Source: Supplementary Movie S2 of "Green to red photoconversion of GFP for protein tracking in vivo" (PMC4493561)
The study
The authors illuminate ordinary GFP variants with a 405 nm laser, as purified protein and in living plant, Drosophila and rat cells, and test whether and how the fluorescence changes, with a view to following protein in cells that already carry GFP.

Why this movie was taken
It is the test in a living cultured plant cell. A tobacco suspension cell carries GFP in the cytosol (called S65T GFP in the movie legend, mGFP4-T in the paper). The paper's drawing of such a cell shows a large vacuole filling most of the interior, with cytosol around it and in strands. The white circle marks the area irradiated at 405 nm (50% laser power, 30 iterations of 111 ms); whether this was repeated during the movie is not stated. Confocal imaging; panels appear to be, left to right, green channel (about 505–530 nm), red channel (about 580–640 nm) and merge. There is no separate red label. 46 frames, about 3 s apart on average; printed clock 0 to 2.341 min. Scale bar 10 µm.

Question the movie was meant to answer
What happens to the green and red signals, inside the circle and in the rest of the cell, over time with local 405 nm irradiation?

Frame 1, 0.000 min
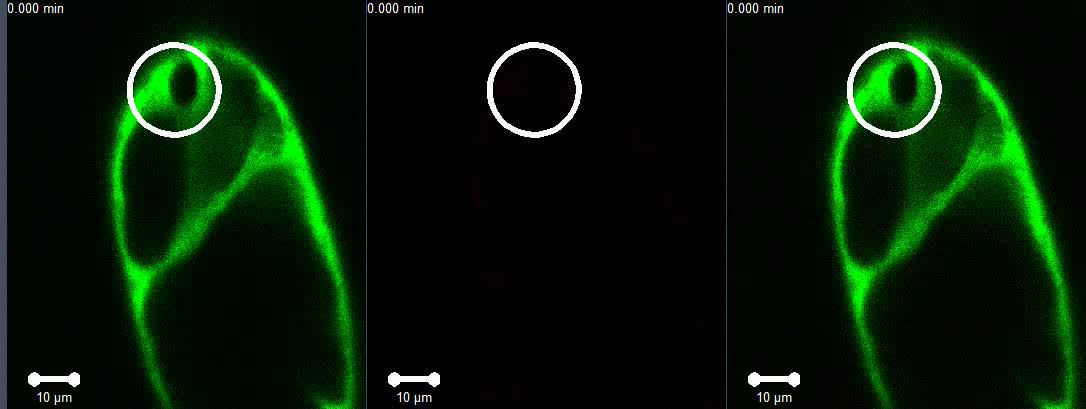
The cell is a living tobacco suspension cell whose vacuole pushes the cytosol into a thin layer beneath the plasma membrane and into strands crossing the interior. GFP free in the cytosol traces that layout: it is bright along the cell periphery and in a thick oblique strand joining the two sides, while the large vacuolar compartments exclude it and stay dark. The irradiation circle, roughly 20 µm across, covers a cytosol-rich pocket at the cell tip around a dark oval. The oval is nearly as dark as the vacuole beside it, so it is probably a small vacuolar lobe; a nucleolus is less likely but can't be ruled out. The fainter signal beside the pocket could be out-of-focus cytosol or part of the nucleus, which small proteins like GFP normally enter.

In S65T variants most chromophores are anionic and excited by blue light. The 405 nm laser is better matched to the neutral form, and intense light can bleach GFP or, in some conditions, convert it to a red-emitting state. Because this cytosol is continuous, any altered GFP could leave the circle by diffusion and, in living plant cells, by streaming.

The cell appears to be at baseline: GFP emits strongly in the green channel, with no loss inside the circle, and the red channel is practically empty. Bleed-through and autofluorescence are therefore negligible at these settings, so later red signal would mean something.

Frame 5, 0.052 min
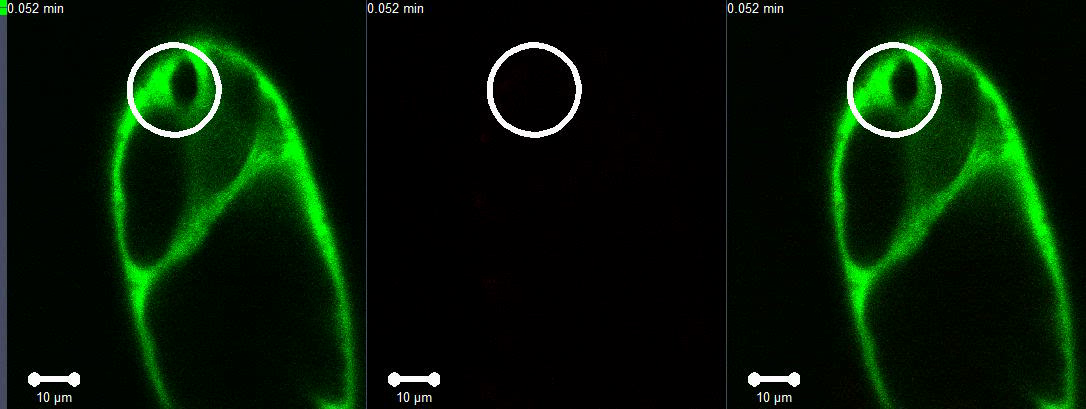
The GFP is still in its unconverted state. Over about 3 s the cytosol in the circle stays as bright in the green channel as before, and the red channel stays empty. The printed clock advances only about 0.8 s per frame, too little for a complete 3.3 s irradiation between any two of these images, so this is probably a pre-irradiation baseline. It also shows that the imaging light alone causes no obvious bleaching or red conversion on this timescale.

The cytoplasm itself is alive and mobile. The oblique strand subtly reshapes, and the cytosol filling its junction with the cell's far side thins, leaving a sharper, more curved vacuolar edge. Actin-myosin-driven streaming and strand remodelling, well known in plant cells, would explain this, though a slight drift in focus could contribute. The oval in the circle holds its shape, so its identity remains open.

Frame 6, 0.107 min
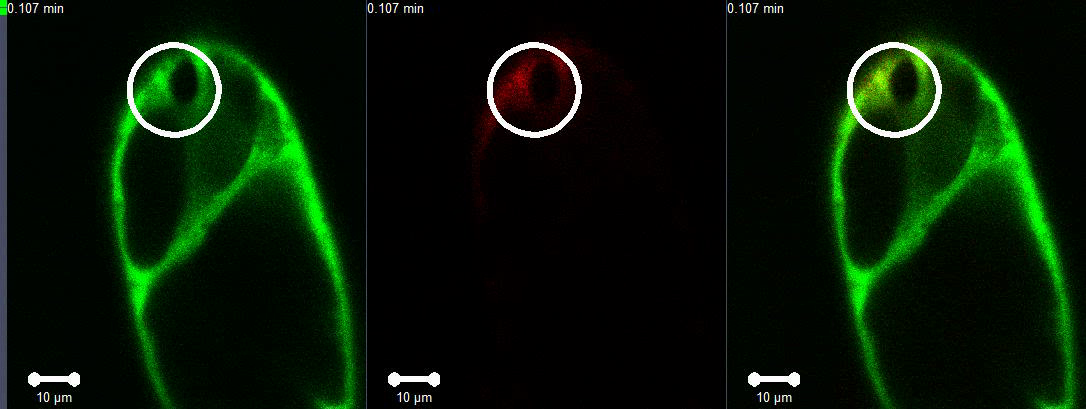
GFP has now been photoconverted: within about 3.3 s, roughly the length of one full irradiation, a red-emitting species appears in the irradiated cytosol where there was essentially none. It is strongest in the thick cytosol beside the dark oval, which stays dark, so the red signal follows GFP-containing cytosol. Green emission drops by more than a quarter inside the circle, so part of the anionic GFP there has been converted, bleached, or both; the two channels cannot give the proportions. The brightest cytosol began near the display ceiling, so the true loss is larger.

The change is not confined to the circle. Green also falls in the adjoining cytosol, by about 25% at the tip and 15% along the near side, but hardly at all in the distant far side. Red signal extends in a fading gradient along the near-side periphery for 10 µm or more and more faintly over the tip, while the large vacuoles remain empty. Exchange explains both: converted GFP diffuses out as fresh GFP enters, over distances free GFP could cover in seconds, perhaps helped by streaming. Stray 405 nm light could also convert some just outside the circle. A soluble species explains this better than fixed, light-induced autofluorescence.

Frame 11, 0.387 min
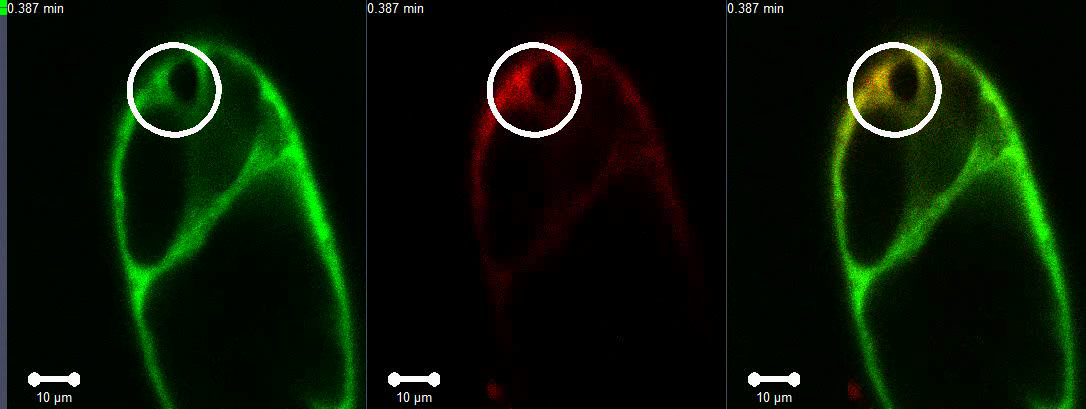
The cell is accumulating red-emitting GFP in the irradiated cytosol while exporting it through the connected cytoplasm. Mean red signal in the circle's cytosol climbs by more than half over about 17 s as green emission there keeps falling. The laser is probably firing repeatedly between images. Timing alone doesn't settle this, because a 3.4 s interval is slightly short for a full 3.3 s irradiation plus a scan. Slow formation of red after one dose is less likely: in the study's leaf-cell movie, red peaks in the first image after each dose and loses more than half its gain within 4 s.

Converted GFP leaves by several routes almost at once. Faint red reaches the far side and the middle of the oblique strand within about 7 s of its first appearance in the pocket, and by now the far-side route has spread at least as far as the near-side one. The strand's lower junction, some 30–40 µm beyond the circle, fills later. Its lag behind mid-strand suggests that the strand is fed partly from the far side or through faint cytosol nearer the pocket. The persistent gradient fits a continuing source feeding a mobile pool, with diffusion and probably streaming carrying it.

Green falls by roughly 30% in the near-side cytosol close to the circle, more at the tip and less in the strand, as expected if depleted cytosol mixes with fresh. The vacuoles and dark oval still exclude both forms. A red spot outside the cell lacks green GFP, so is probably unrelated.

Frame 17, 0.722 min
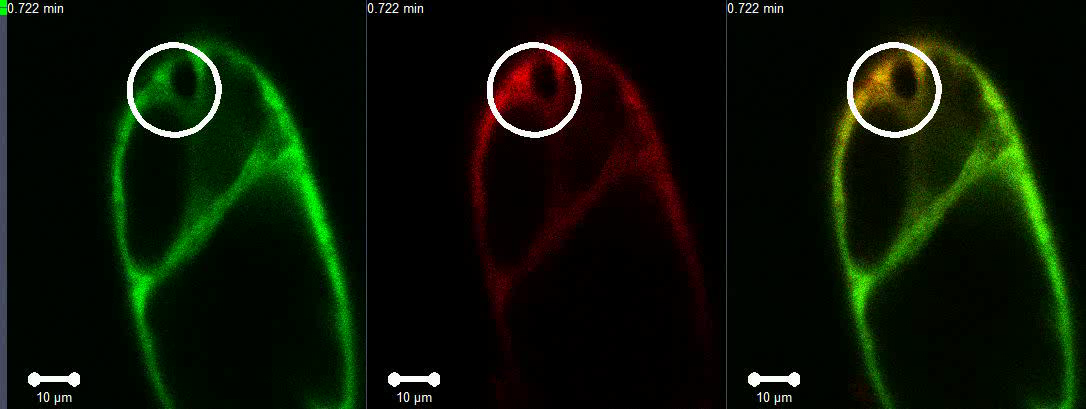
The cell is now turning a local patch of converted GFP into a cell-wide pool. Over these 20 s, red signal in the irradiated pocket rises only slightly and seems to be nearing a plateau, while it keeps building steadily in the near-side periphery, the oblique strand and the far-side cytosol, where it is now clear well below the strand's junction. The gradient is therefore flattening, though the pocket remains brightest.

If a single dose had only been redistributing, the pocket should have lost red as distant cytosol gained it. It hasn't, so new red GFP is probably still being made by repeated irradiation, with export and a shrinking green supply (perhaps also some red bleaching) limiting its level there.

Green emission falls further in the pocket and near-side periphery and slightly in the strand and upper far side, but the most distant cytosol still has nearly all of its starting green. That ordering by distance fits depleted and fresh cytosol exchanging, and it means imaging has bleached little so far. The vacuoles stay dark, so the tonoplast still confines both forms.

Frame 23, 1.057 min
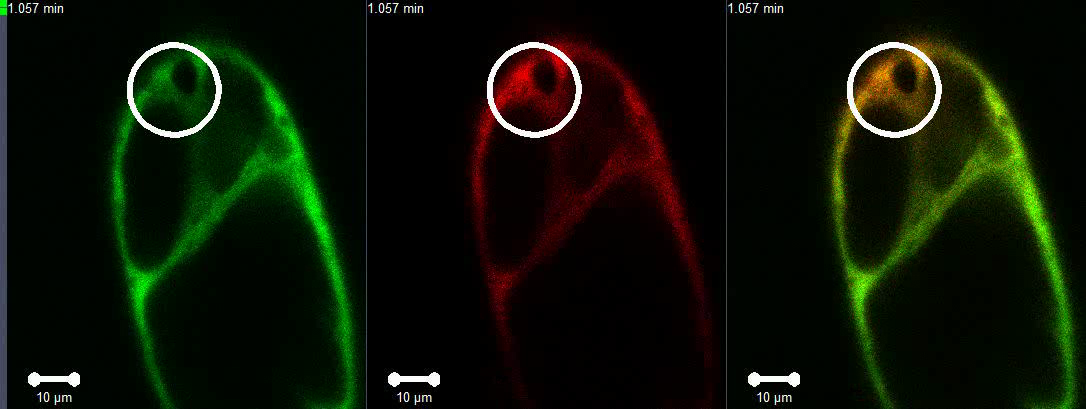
The cell is nearing a balance at the irradiated site while red GFP keeps filling the rest of its cytosol. Over these 20 s the pocket gains little red, but the strand, its lower junction and the far-side cytosol gain it gradually, without a visible travelling front. Diffusion and streaming back and forth through connected cytosol would smooth delivery like this. The pocket stays brightest, so conversion there still appears to be roughly matching export and any red bleaching.

Green emission slips further in the pocket and across much of the rest of the cell, as expected if the whole cytosolic pool feeds the reaction, with some imaging bleaching possible.

The cytoplasm keeps remodelling. The dark oval in the pocket loses about a quarter of its area as cytosol fills its lower end, and the vacuole begins to push up into the pocket beside it. That deformability favours a vacuolar lobe, although a shift out of the focal plane would look similar. Small GFP-excluding bodies, probably organelles or small vacuoles, become distinct in the far-side cytosol near the strand junction, and the strand's outline shifts. A faint band from beneath the pocket to mid-strand brightens in both channels even as green fades elsewhere, so cytosol is probably gathering there; it may offer a shorter route. Exclusion from the vacuoles persists.

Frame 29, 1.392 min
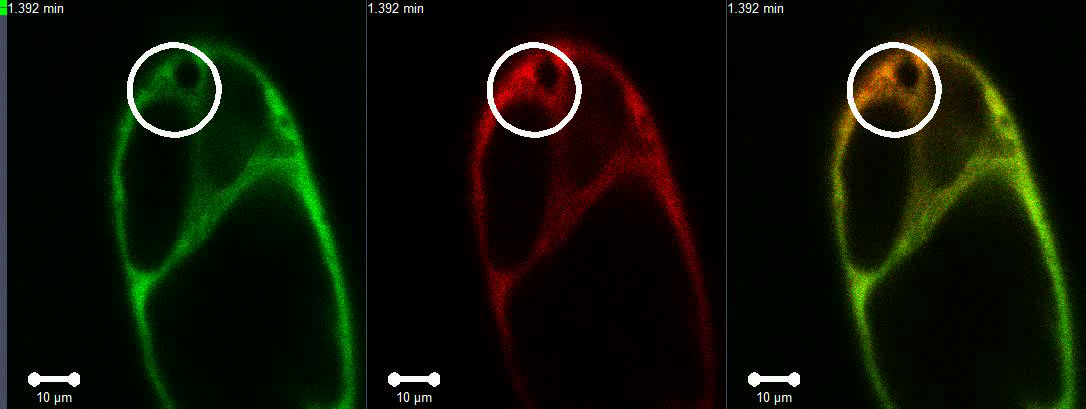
The cell is holding a near-steady level of red GFP at the irradiated site while the connected cytosol continues to catch up. Over these 20 s, mean red signal in the pocket barely changes, but it still rises slowly in the strand and far-side cytosol. Green emission falls a little further in the pocket and over most of the periphery, so the red-to-green ratio climbs even where red is flat. Continued conversion balanced by export, with some red bleaching, still explains this best. The shallower but persistent gradient suggests that mixing through the thin cytosol is slower than production at the source.

The cytoplasm is still mobile after about a minute of probable repeated irradiation, so transport has not visibly stalled. The middle of the strand broadens, which may be why its green holds steady, and its far-side junction flattens. The dark oval shrinks by another fifth or so, its lower end giving way to cytosol, while the vacuole edges slightly farther into the pocket. Cytosol in the circle is therefore being rearranged rather than lost from this plane, so thinning is unlikely to explain its falling green. The vacuoles still exclude both forms, with no sign of tonoplast leakage.

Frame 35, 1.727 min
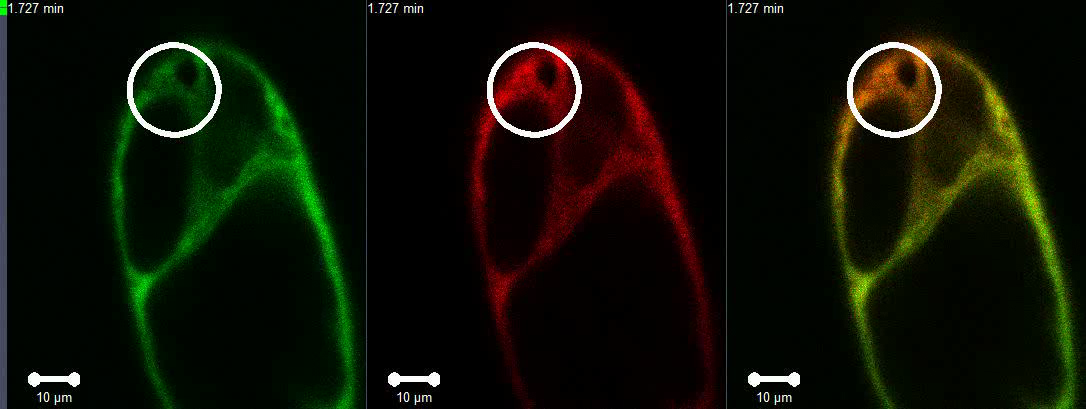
The cell keeps blending red GFP into its whole cytosolic pool while the irradiated pocket stays on its plateau. Over these 20 s, the pocket's red signal is essentially flat, but the strand's lower junction and much of the far-side cytosol gain a little more, so the gradient shallows without disappearing. Green emission slips slightly almost everywhere, including far from the circle. That is expected if unconverted GFP keeps reaching the irradiated site and returns converted or bleached, though imaging may add some bleaching. The remaining gradient still points to ongoing production at the pocket.

The cytoplasm keeps remodelling. The dark oval loses about another fifth of its area, and the vacuole rises a little farther into the pocket. The upper edge of the strand becomes more sharply notched where the band from the pocket meets it, the band itself brightens, and the strand narrows toward its near-side junction. Cytosol at the lowest visible part of the far side, which had dimmed, brightens again, through local movement or a small shift of focus. Continued shape change and vacuolar exclusion suggest that transport and the tonoplast remain intact, with no overt photodamage.

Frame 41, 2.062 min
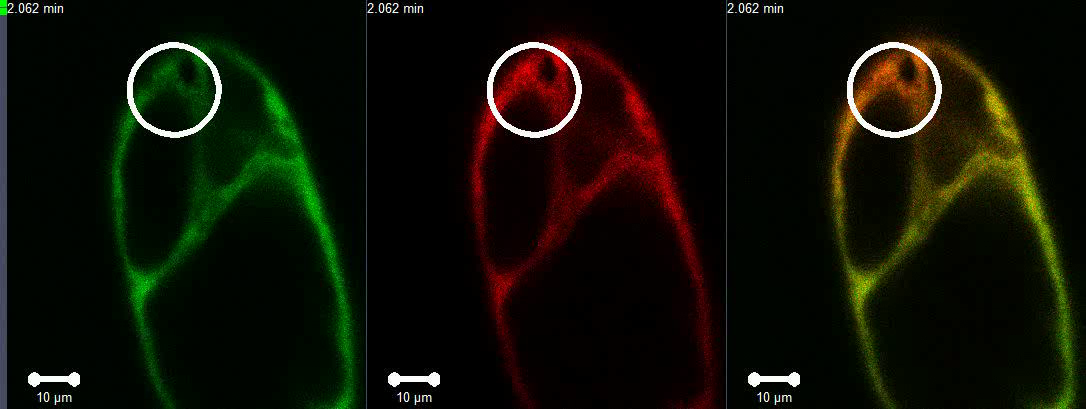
The cell is moving closer to a uniform mix of green and red GFP, but the irradiated pocket still stands apart. Over these 20 s mean red signal there stays roughly flat while green emission slips a little. In the strand and far-side cytosol, the red-to-green ratio edges up, partly because green keeps falling. The most distant cytosol remains the greenest, so exchange through the thin layer still lags behind conversion at the pocket, assuming irradiation continues.

Remodelling is clearer than the colour change. The web of cytosol where the band from the pocket meets the oblique strand retracts, and the band above it brightens slightly into a more distinct thread. The strand slims modestly through its middle. Cytosol is probably being redistributed along these routes, though a focus shift could contribute. The dark oval continues its steady shrinkage, to about a third of its area before remodelling began, as the vacuole pushes farther into the pocket. A deformable vacuolar lobe fits this better than a nucleolus, but it may simply be leaving the focal plane. The large vacuoles still exclude both GFP forms.

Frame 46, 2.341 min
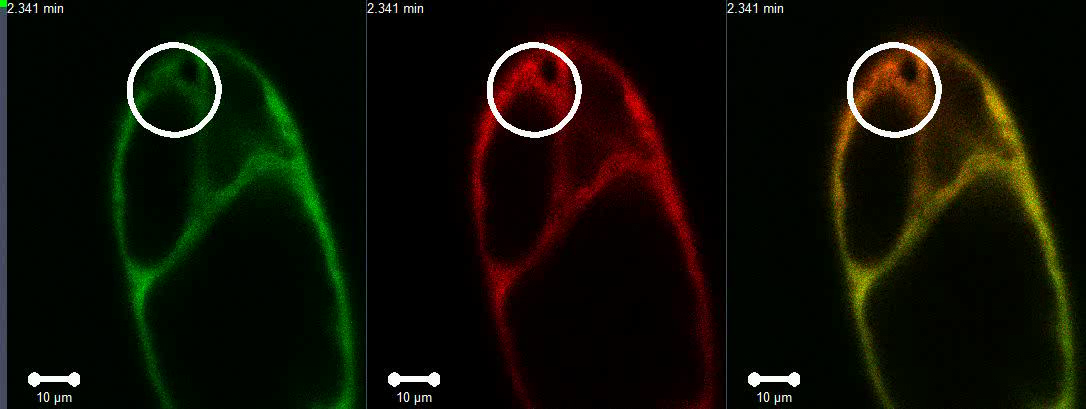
The cell ends the movie close to a balance between making red GFP at the irradiated site and mixing it through the cytosol. Over the last 17 s, red signal in the pocket and far-side cytosol changes no more than it flickers between images, and green slips only slightly. The pocket still has the highest red-to-green ratio and the most distant cytosol the lowest. Without continued conversion, two minutes of mixing should probably have largely erased that difference, though slow exchange from the pocket could help preserve it.

The strand thins and smooths through its middle, while the thread from the pocket persists, so the cytoplasm is still remodelling. The dark oval holds its reduced size and stays dark, leaving its identity open.

Overall, 405 nm light lowered green emission and produced red GFP locally. The red form then spread throughout the visible cytosol, but not into the vacuoles, as expected of freely mobile protein behind an intact tonoplast.

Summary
A large vacuole confines this tobacco cell's GFP to peripheral cytosol, connecting strands and a thick pocket at the tip. At 0 and 0.052 min the GFP is green only. By 0.107 min a red-emitting form appears in the irradiated pocket, where green falls by more than a quarter; green also falls just outside the circle, and red already extends into the adjoining periphery. Faint red reaches the strand and far side by about 0.16–0.22 min and is clear there by 0.387 min. Red in the pocket nears a plateau by about 0.7 min, while distant cytosol keeps gaining red until roughly 2 min. Green declines throughout the cell, by about 70% in the circle and less with distance. At 2.341 min the pocket is still the reddest and the most distant cytosol the greenest.

Continued conversion in the pocket, balanced by export and perhaps red bleaching, would explain this, with diffusion and probably streaming mixing both forms through one cytosol. Repeated irradiation isn't stated but is well supported: in the study's leaf-cell movie, with doses 22 s apart, red at the site loses more than half its gain within 4 s of each dose, whereas here mean red in the circle never falls appreciably. The vacuoles stay dark and the strands keep remodelling.

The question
Inside the circle, green falls and red rises from almost nothing to a plateau (0, 0.107, 0.722 min). Elsewhere, red arrives later in connected cytosol and keeps rising as green declines more gently (1.057, 1.727, 2.341 min), leaving a shallow gradient.

The movie answers this clearly for the direction, place and order of the changes. It answers only partly why they occur. Green loss combines conversion, bleaching and exchange, in unknown proportions. Imaging alone caused no measurable green loss over the first five scans, but with no unirradiated cell or GFP-free control, slow imaging bleaching and light-induced autofluorescence can't be fully excluded. Red spreading throughout GFP-containing cytosol favours converted, mobile GFP. The movie also can't show the chemistry: GFP can turn red by oxidation or under low-oxygen, reducing conditions (PMC7405548).

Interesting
First, red GFP at 0.107 min extends somewhat farther down the near side than over the tip, but by 0.163 min faint red reaches farther on the far side, and the strand's middle gains it before its near-side junction. Several routes probably act at once, including cytosol outside this plane; streaming or stray light could contribute. Confidence is moderate for the order and low for its cause. A single pulse, fast 3D imaging and actin or myosin inhibition would test it.

Second, from about 0.7 to 2.06 min the vacuole bulges into the irradiated pocket while the dark oval shrinks to about a third of its area. This could be ordinary vacuolar remodelling, a response to violet light, or focal drift. Confidence is high that the shape in this plane changes, low that light causes it. A tonoplast marker in z-stacks, with irradiated and unirradiated cells, would help.

Third, from about 1 min the faint band beneath the pocket brightens into a thread carrying both GFP forms to the strand, while green fades in most of the cell. It may be a new strand forming and a transport shortcut. Confidence is moderate that cytosol gathers there, low for function. Actin labelling, z-stacks and single-pulse conversion at one end would test this.

